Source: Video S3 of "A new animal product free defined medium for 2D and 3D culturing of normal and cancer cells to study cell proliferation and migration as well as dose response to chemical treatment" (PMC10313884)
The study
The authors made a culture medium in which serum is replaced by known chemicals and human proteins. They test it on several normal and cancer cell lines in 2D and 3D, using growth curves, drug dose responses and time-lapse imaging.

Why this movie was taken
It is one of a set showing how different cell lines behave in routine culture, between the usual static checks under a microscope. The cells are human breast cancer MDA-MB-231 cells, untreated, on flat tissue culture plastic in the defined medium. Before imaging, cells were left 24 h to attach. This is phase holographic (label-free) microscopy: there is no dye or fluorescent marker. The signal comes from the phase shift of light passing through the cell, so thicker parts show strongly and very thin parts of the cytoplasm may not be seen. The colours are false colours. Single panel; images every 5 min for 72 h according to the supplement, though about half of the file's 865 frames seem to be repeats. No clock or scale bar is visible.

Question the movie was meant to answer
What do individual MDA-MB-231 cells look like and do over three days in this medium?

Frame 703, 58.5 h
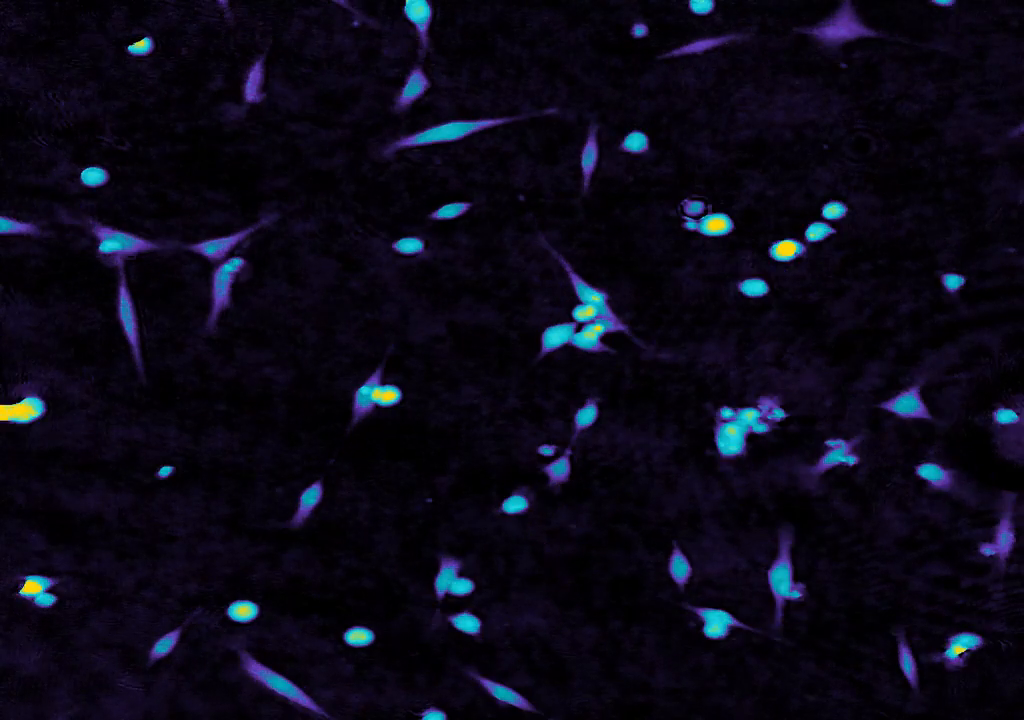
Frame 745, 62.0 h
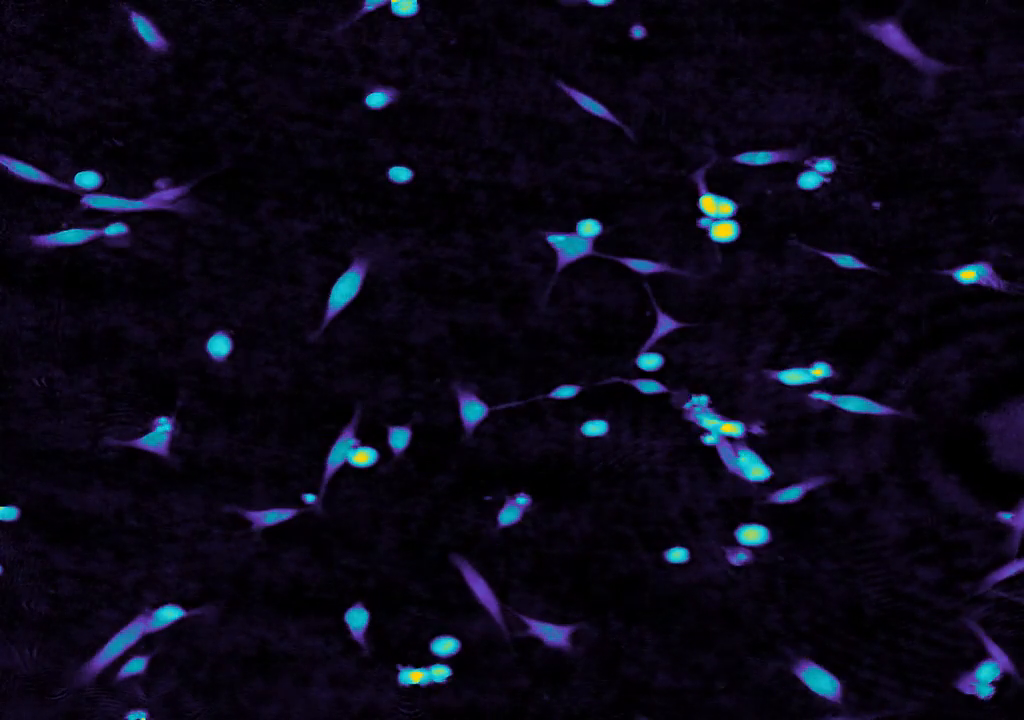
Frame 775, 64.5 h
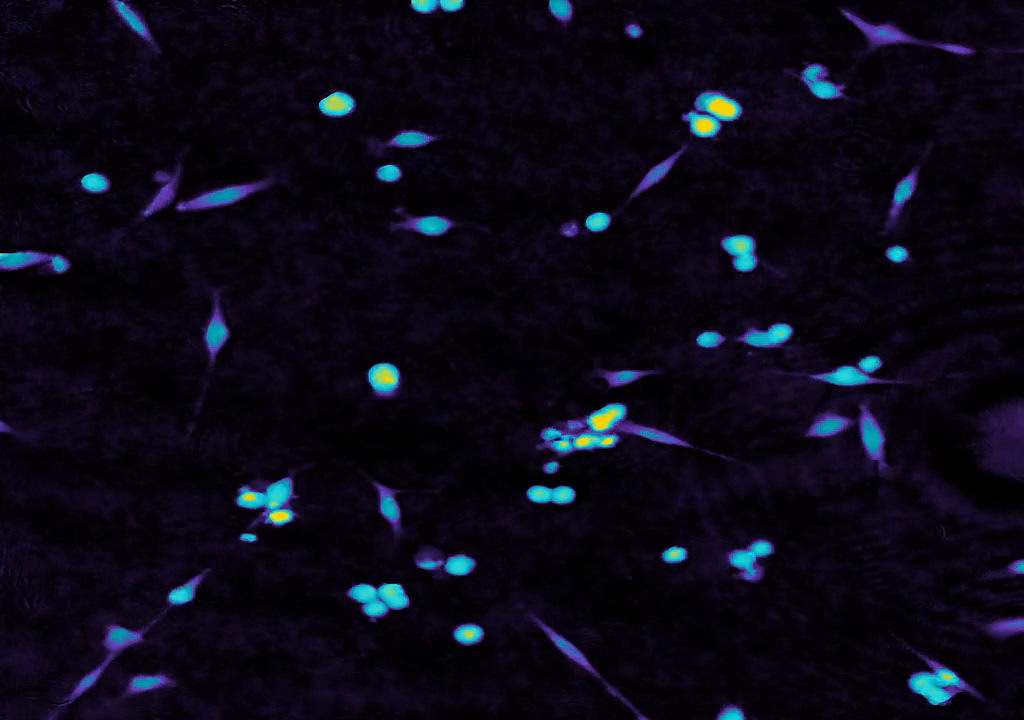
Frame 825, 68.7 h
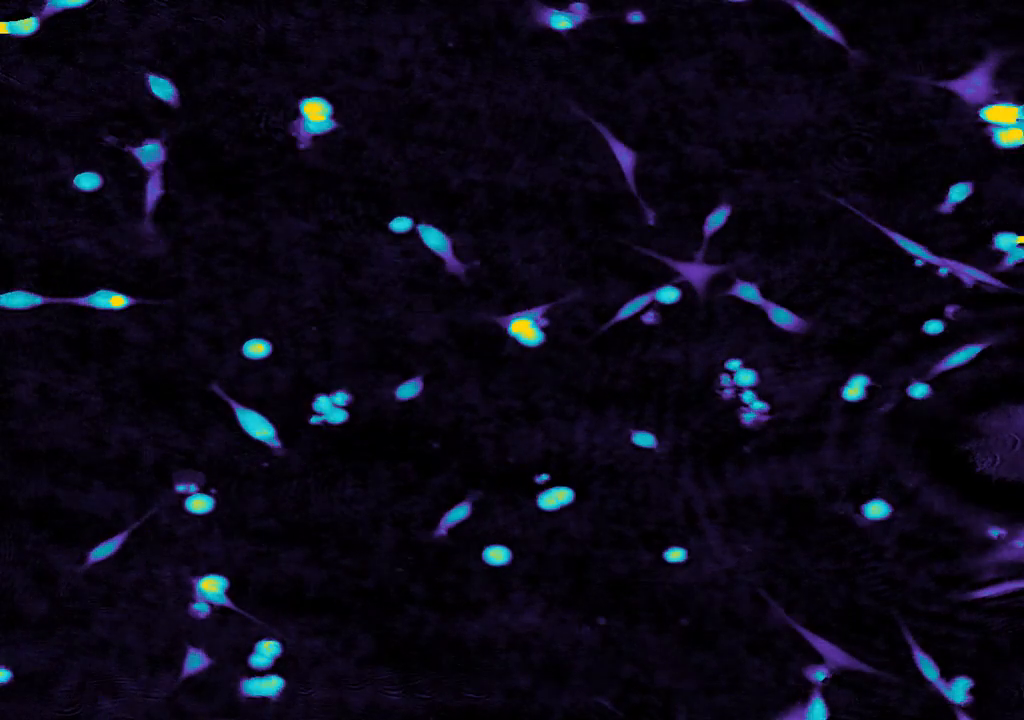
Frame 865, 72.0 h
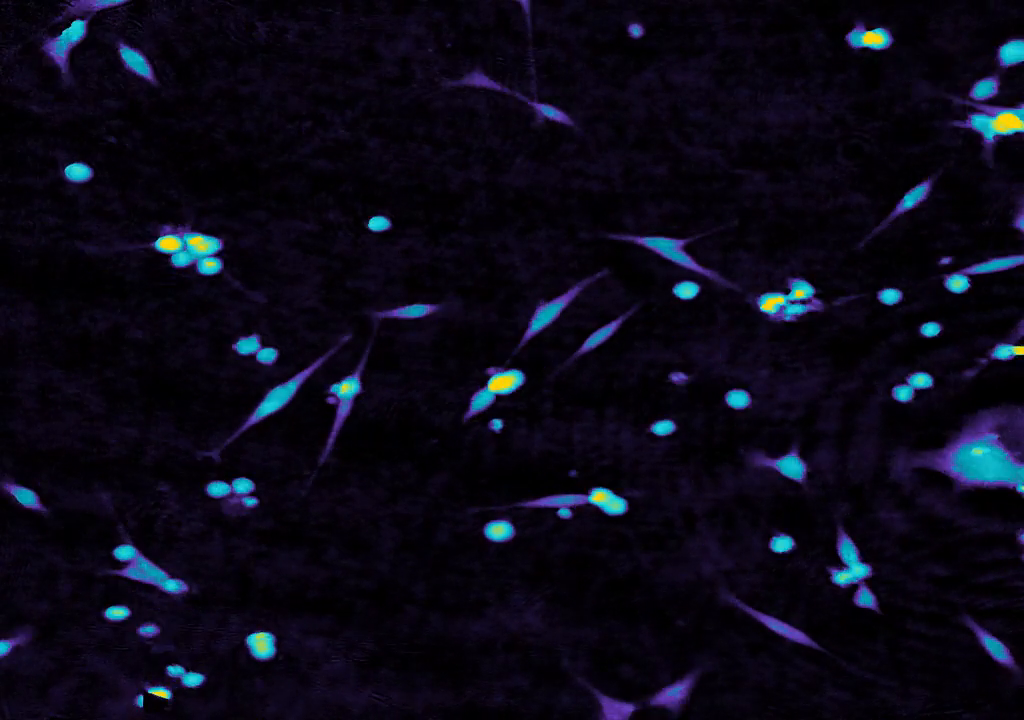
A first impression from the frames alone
A cell seems to start rounding, respread, round again and only then divide. Seen: tracked in the notes, a cell rounds, elongates within about half an hour, rounds again and about four hours later two smaller cells occupy its place. Established: cells can back out of mitotic entry before the late-prophase commitment point, especially under stress. Inference: the first rounding may be an aborted mitotic entry, which would link the movie's reversible rounding to its late, slow divisions. The duller alternative is two unrelated events, a brief loss of adhesion followed by detachment and a normal mitosis.

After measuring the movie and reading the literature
Crawling cancer cell rounds repeatedly before dividing
One breast cancer cell rounds up, partly stretches out again, rounds a second time and splits in two, but it had rounded and respread twice in the hours before and similar shape changes are common in other cells, so a failed start to division is possible but not shown.

No test of chromatin or cyclin B1 is possible here, so whether the first rounding was a failed start to mitosis cannot be decided.

The sequence itself is real, in one cell. A spindle on the left shortens at 66.3-66.8 h, partly elongates at 67.0-67.4 h, rounds fully by 68.0 h and becomes two bodies at 71.8 h. It stays isolated during the roundings and its integrated signal is nearly constant. The movie is stretched sideways 1.42-fold, which makes balls look oval; the sequence survives correction. The film ends one frame after the split.

Looking back weakens the aborted-mitosis reading. The cell had already rounded and respread at about 60.2 h (by eye) and at 62.2 h, the latter in a smaller outline than at 66.8 h. Periodic loss of grip during crawling explains three reversible roundings more simply than three attempts at mitosis. Such dips are common: 25 of 70 control three-hour windows, in 24 of 53 cells. Another cell stayed round for about 40-50 min, respread and had not divided four hours later, although its brief two-lobed shape leaves a failed division possible.

Several measurements go the other way. Dips occur in 6 of 9 histories before division, a higher share than in controls in every comparison, though not significantly (p = 0.11-0.15; 4 of 7, p = 0.43, without the two cells picked for the pattern). The groups are not perfectly matched. The first rounding also falls within the size and height range of other cells' mitotic plateaus. A second cell gives a cleaner version: a ball for about an hour, over an hour respread, round again, then division with both daughters spreading. So the pattern is seen in two cells, cause untested.

The proposed link with slow division is not supported. The target stayed round 230-250 min, but two others took about 190 and 270 min, so 3 of 16 counted divisions were slow. The 190 min cell went straight from spindle to round in the frames viewed, and the second retrying cell divided after about 30 min.

The paper reports fast-moving cells and several divisions with rounding, nothing on reversal in the text read, and no figure caption covers this experiment. The nearest opened paper shows that interphase cells losing adhesion round up much like mitotic cells. There is no second MDA-MB-231 movie and no serum control; JIMT-1 gave two weak candidates. What remains is a small descriptive case of a known kind.

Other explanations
(1) One drawn-out entry into mitosis, adhesion lost in steps at 66.3-67.8 h: about 18%. For: about an hour between the roundings; height rises 5.4, 6.8, about 8.3; adhesion complexes shrink in G2 hours before mitosis (PMC6122981). Against: same-cell roundings at 60 and 62 h. (2) Aborted entry (antephase reversal): about 12%. For: first rounding is within other cells' mitotic range; cell #42 rounds for about 60 min at height up to 8.4, respreads for over 1 h, rounds again and divides with both daughters spreading. Against: similar roundings without division; link to slow mitosis not supported, since #42's second rounding took about 30 min and #637 took about 190 min after going straight from spindle to round in the frames viewed (short history only). (3) Final split is fragmentation or death: about 4%; for it lumpy halves and no follow-up, against it a stable integrated signal and a two-body split. (4) Cell swap or display artefact: under 1%; cell isolated, signal continuous; the stretch alters aspect values only.

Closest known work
Nearest opened: PMC10165398 (passages): interphase cells that partly lose adhesion round up in a way that superficially resembles mitotic rounding; states that cancer cells also round in interphase when switching to amoeboid migration. Same: interphase rounding, same ambiguity. Differs: enzyme-induced in HeLa. PMC6122981 (opened): adhesion complexes shrink in G2, hours before mitosis; no round-respread cycles in the passages read. PMC5007458 (opened): cites reversible stress arrest in antephase; its own subject is DNA damage. PMC11327030 (not opened, search text): mesenchymal-amoeboid transition in MDA-MB-231 promoted in 3D. PMC9106588 (not opened, search text): CDK1-cyclin B1 drives focal adhesion loss at mitotic entry. Left as new: only the description of repeated spontaneous rounding and respreading before division in 2 MDA-MB-231 cells.

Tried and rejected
Cell swap (rejected: isolated, constant signal). Repeated or spliced frames f741-865 (none; consecutive differences 5.4-7.8). Oval shape as elongation (1.42x stretch, corrected). Height as a mitosis marker (rejected: 6.8-8.0 is reached in roundings that reverse, and overlaps the mitotic plateaus). My earlier wording that the target's division is unusually slow was narrowed after adding #164 and #637. Automatic division detector v1 found only one case, replaced by v2 plus eye check. Bout lists of 54 and 10 contained divisions and are not used as counts.

